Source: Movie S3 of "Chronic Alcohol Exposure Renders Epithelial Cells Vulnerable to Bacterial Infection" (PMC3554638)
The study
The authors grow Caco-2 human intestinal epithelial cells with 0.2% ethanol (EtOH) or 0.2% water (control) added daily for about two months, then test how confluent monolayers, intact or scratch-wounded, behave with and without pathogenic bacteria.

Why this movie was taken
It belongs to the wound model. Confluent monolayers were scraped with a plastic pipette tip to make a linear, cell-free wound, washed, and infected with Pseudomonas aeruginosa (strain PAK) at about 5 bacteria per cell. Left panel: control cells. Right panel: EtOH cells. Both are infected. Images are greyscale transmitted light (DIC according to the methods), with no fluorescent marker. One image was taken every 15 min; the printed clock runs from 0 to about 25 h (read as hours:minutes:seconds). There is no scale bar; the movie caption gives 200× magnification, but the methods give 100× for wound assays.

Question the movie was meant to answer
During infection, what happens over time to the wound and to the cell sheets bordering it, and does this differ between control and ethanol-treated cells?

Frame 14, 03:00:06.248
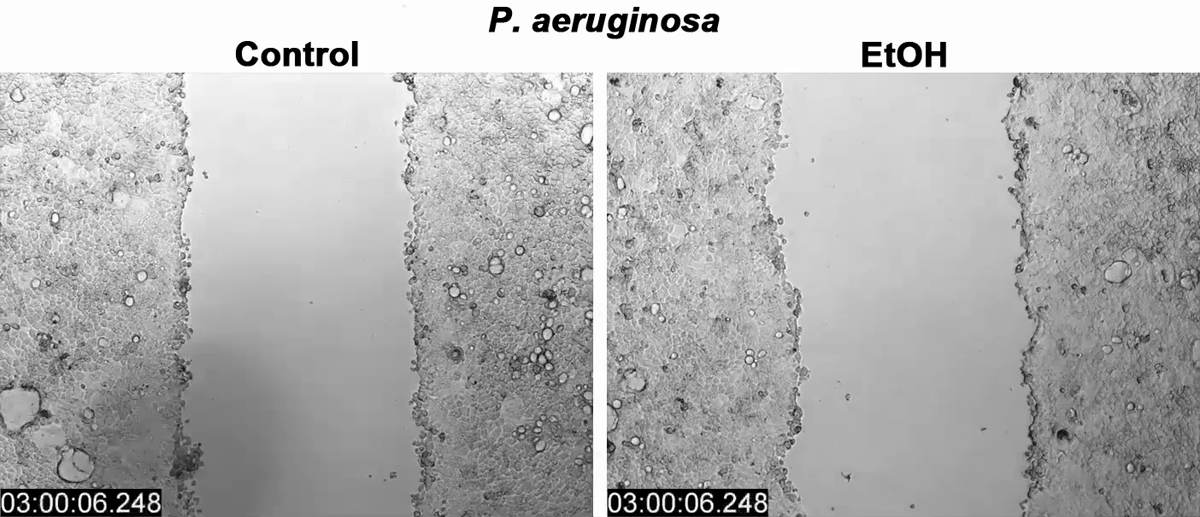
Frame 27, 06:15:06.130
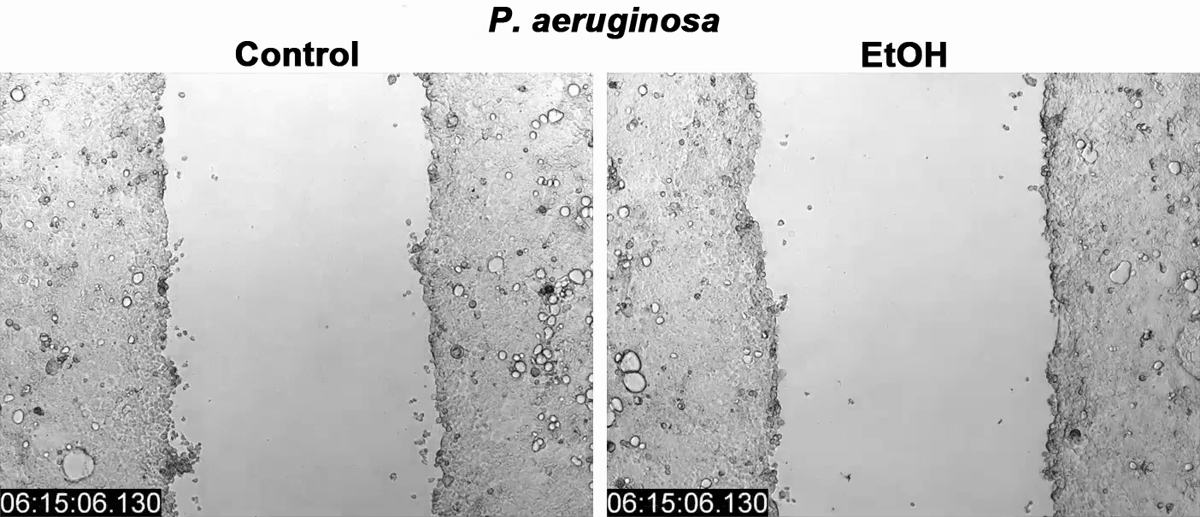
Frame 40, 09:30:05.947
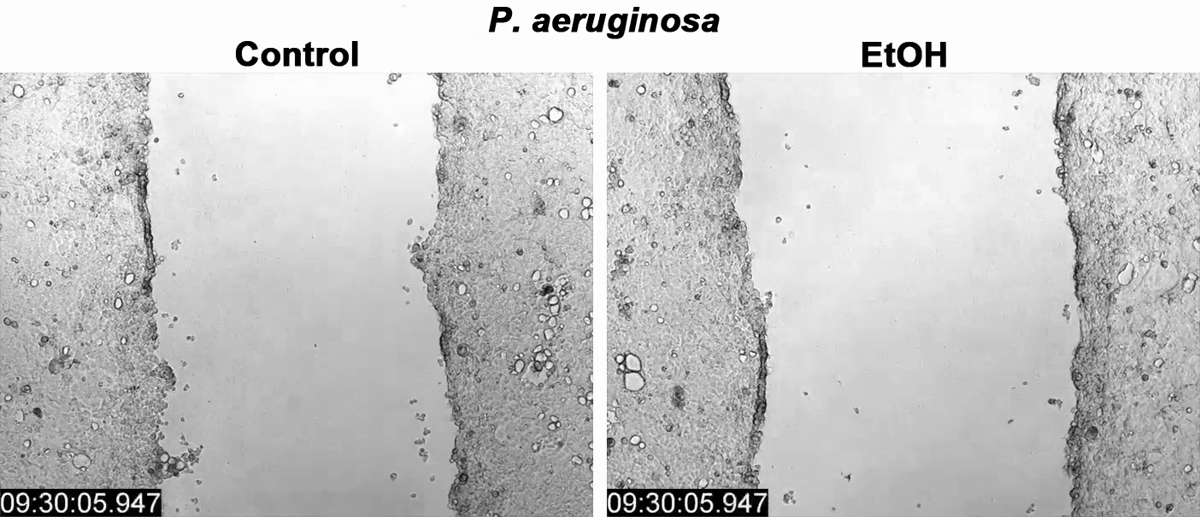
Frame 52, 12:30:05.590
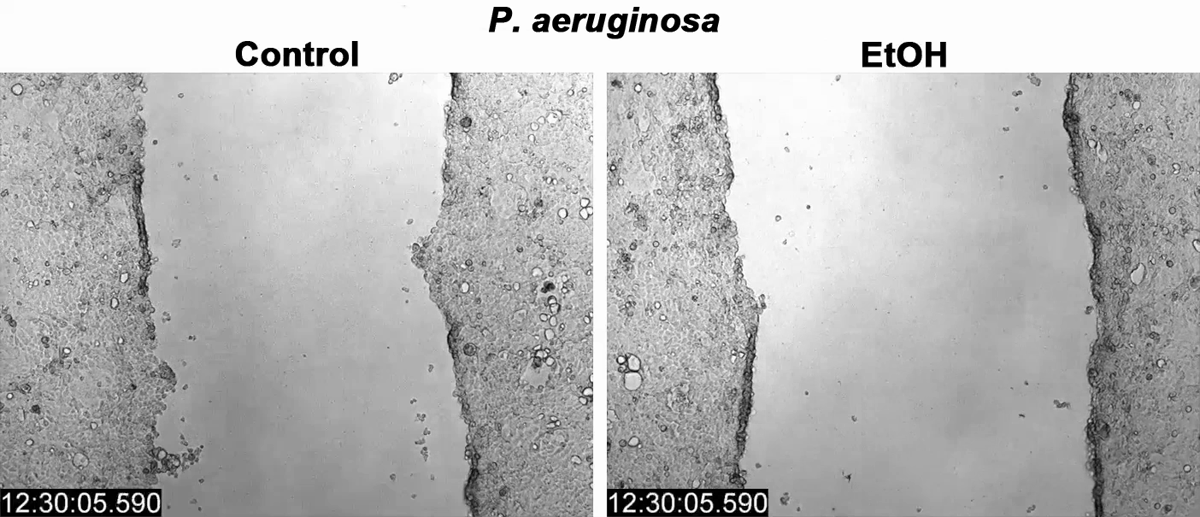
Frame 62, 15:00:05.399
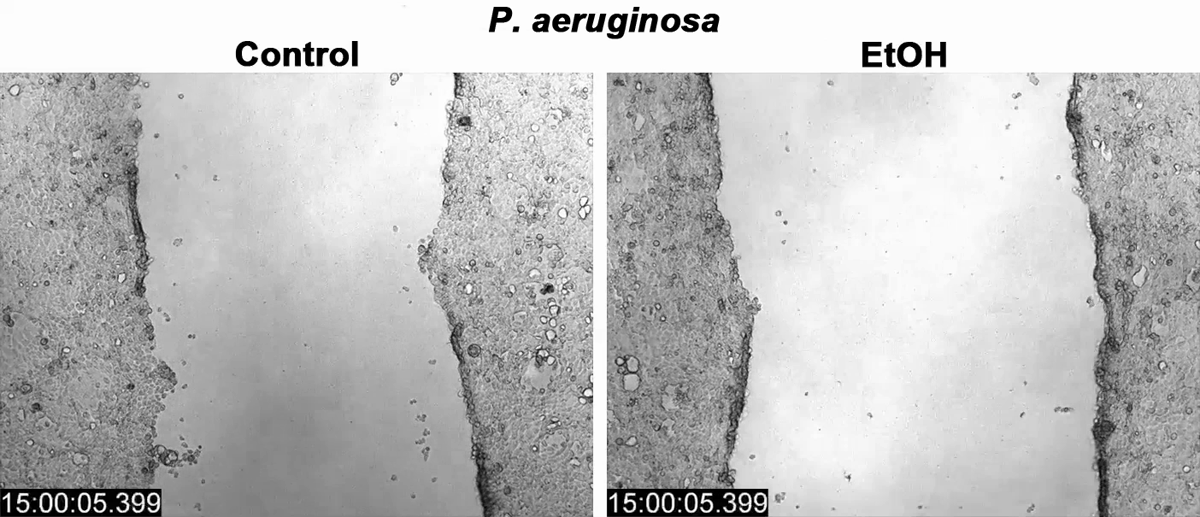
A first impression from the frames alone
Infected epithelium behaves like a dewetting layer: lag, receding rim, pinned points, then interior holes. Seen: after almost 3 h of static borders, the edges recede fast and then slow. The rim darkens and thickens, a few promontories stay pinned, and flat ragged openings later appear far from the wound. Established: epithelial layers can dewet when contractile tension outweighs cell-substrate adhesion, and rims and holes are typical of dewetting films. Inference: the infection may push the sheet through this balance instead of only blocking migration, and ethanol may shift the speed of the transition more than its nature. The notes give the pieces but not this single physical explanation.

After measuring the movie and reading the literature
Infected gut-cell sheets pull back from a scratch
About three hours into Pseudomonas infection, the gut-cell sheets on both sides of a scratch in one movie pull back as connected sheets and bunch up at the edge, while small ragged openings inside the sheets appear much later.

No force, adhesion, depth or same-field death measurement exists for these wounds, so the proposed cause, a sheet whose tension beats its grip, cannot be tested here. What can be tested is how the edge moves.

The source paper plots wound widening and its increase by ethanol (Fig. 3B). In this movie, 2 of 2 wounds stay almost still for about 3 h and then widen. Ethanol widens at 12 px/h and slows to 5.3 px/h at 11.75 h. Control barely changes speed (5.5 to 4.2 px/h), so 'fast then slow' holds clearly for 1 of 2.

In 4 of 4 borders, tissue inside the sheet moves away from the wound, most near the edge and hardly at all 120-140 px deeper. Sloughing of edge cells would leave that tissue in place, although some cells are left behind. All four borders darken relative to the interior; none of four uninfected borders does in 11 h. The rim does not grow steadily, and whether it is piled, curled, alive or dead is unknown.

Retraction probably precedes widespread death: in separate, unwounded sheets dye uptake is at most 0.10% of area from 5 to 12.5 h, by when over half the widening has happened. That comparison crosses experiments, and a few stained cells are present earlier beside the first openings.

The hole part of the claim is weak. Early bright openings are blisters that can vanish and also form without infection. Flat ragged openings come late; I followed one in detail, visible from about 14.75 h, and automatic detection found under 1% of interior area. Their timing fits cell death as well as tension. One physical transition for edges and holes is therefore not supported in this movie.

Listeria is the more film-like case: both wounds recede abruptly near 8 h with heavy rims, and holes fill 20-34% of the interior by 11 h. In 2 of 2 intact Listeria sheets, open area grows before dye uptake rises. But its moving band is only 40-60 px deep, and Salmonella recedes without an obvious rim, so behaviour is not uniform.

Epithelial de-wetting with a rim is known, as is Pseudomonas-induced retraction of endothelial cells. What remains is the graded displacement and rim in infected, scratched epithelium: a new case of a known kind. The deciding experiment is wound imaging with death dye, traction measurement and blebbistatin in the same field.

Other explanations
(a) Edge cells die and slough. For: scattered cells left behind. Against: tissue tens of px inside moved up to 52 px. As main cause 0.12. (b) Dark rim is dead debris or a curled, lifted edge. One tracked-by-eye landmark cell is carried with tissue and reached by the rim, so the rim contains incorporated tissue; piling, curling and viability cannot be separated. Rim mostly dead by 25 h 0.4. (c) Late S3 holes come from cell death. For: timing matches S5 PI rise (14-16 h EtOH, 17-19 h control) and openings lie beside PI-positive cells. Against: in Listeria S7, 2 of 2 sheets gain flat area before PI exceeds its starting level or visibly rises (control 32% flat at 9 h, PI 0.03%; EtOH 8.3% at 10 h, PI 0.19% against 0.29% at start; flat area includes about 1-2% blisters and was checked only against frames). 0.6 for S3. (d) Early bright openings as dewetting holes: rejected, they are blisters also made uninfected. (e) Drift, focus, illumination: rejected for edges; they add noise to darkness, hence ratios. (f) Trigger by injected toxins, proteases or LecB: untested, not separable here.

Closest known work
Nearest opened for the bacterium: PMC3953407 (passages): P. aeruginosa causes T3SS-dependent retraction of HUVEC within hours, aided by LasB. Same: bacterium and cell retraction. Differs: endothelium, no scratch, no rim or displacement profile; secretome left E-cadherin intact in A549. Nearest opened for the physics: PMC11378474 (passages), review of epithelial wetting/de-wetting with a 3D rim from competition of traction and contractility; no infection. It cites Perez-Gonzalez et al. and Douezan & Brochard-Wyart, neither opened. Abstracts only: PMC7064779 (LecB, integrin internalisation, blocked wound healing); PMC5490010 and PMC10959525 (dewetting theory of toxin-induced tunnels in single endothelial cells). Source PMC3554638 (opened) plots wound enlargement. What is left as new: the graded displacement and rim formation in a P. aeruginosa-infected, scratched epithelial sheet.

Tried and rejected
First texture segmentation failed, replaced. First rim script crashed, rewritten. First hole detector and first interior flat-area measure missed holes visible by eye, so their near-zero results are not counted as absence; a relative threshold worked on Listeria but still under-counts S3, and its bright-dome column is unreliable. S1 width fit saturates at about 122 px, so later S1 widths were not used. Early bright openings as dewetting holes: rejected. My earlier draft said S5 PI never exceeded 0.1% before 12.5 h; control was 0.13-0.16% in the first 2.5 h, now corrected. Micrometres not given because magnification is inconsistent. Salmonella judged by eye. Six literature searches by title and abstract found no infected epithelial sheet described as dewetting; absence from them is weak evidence.

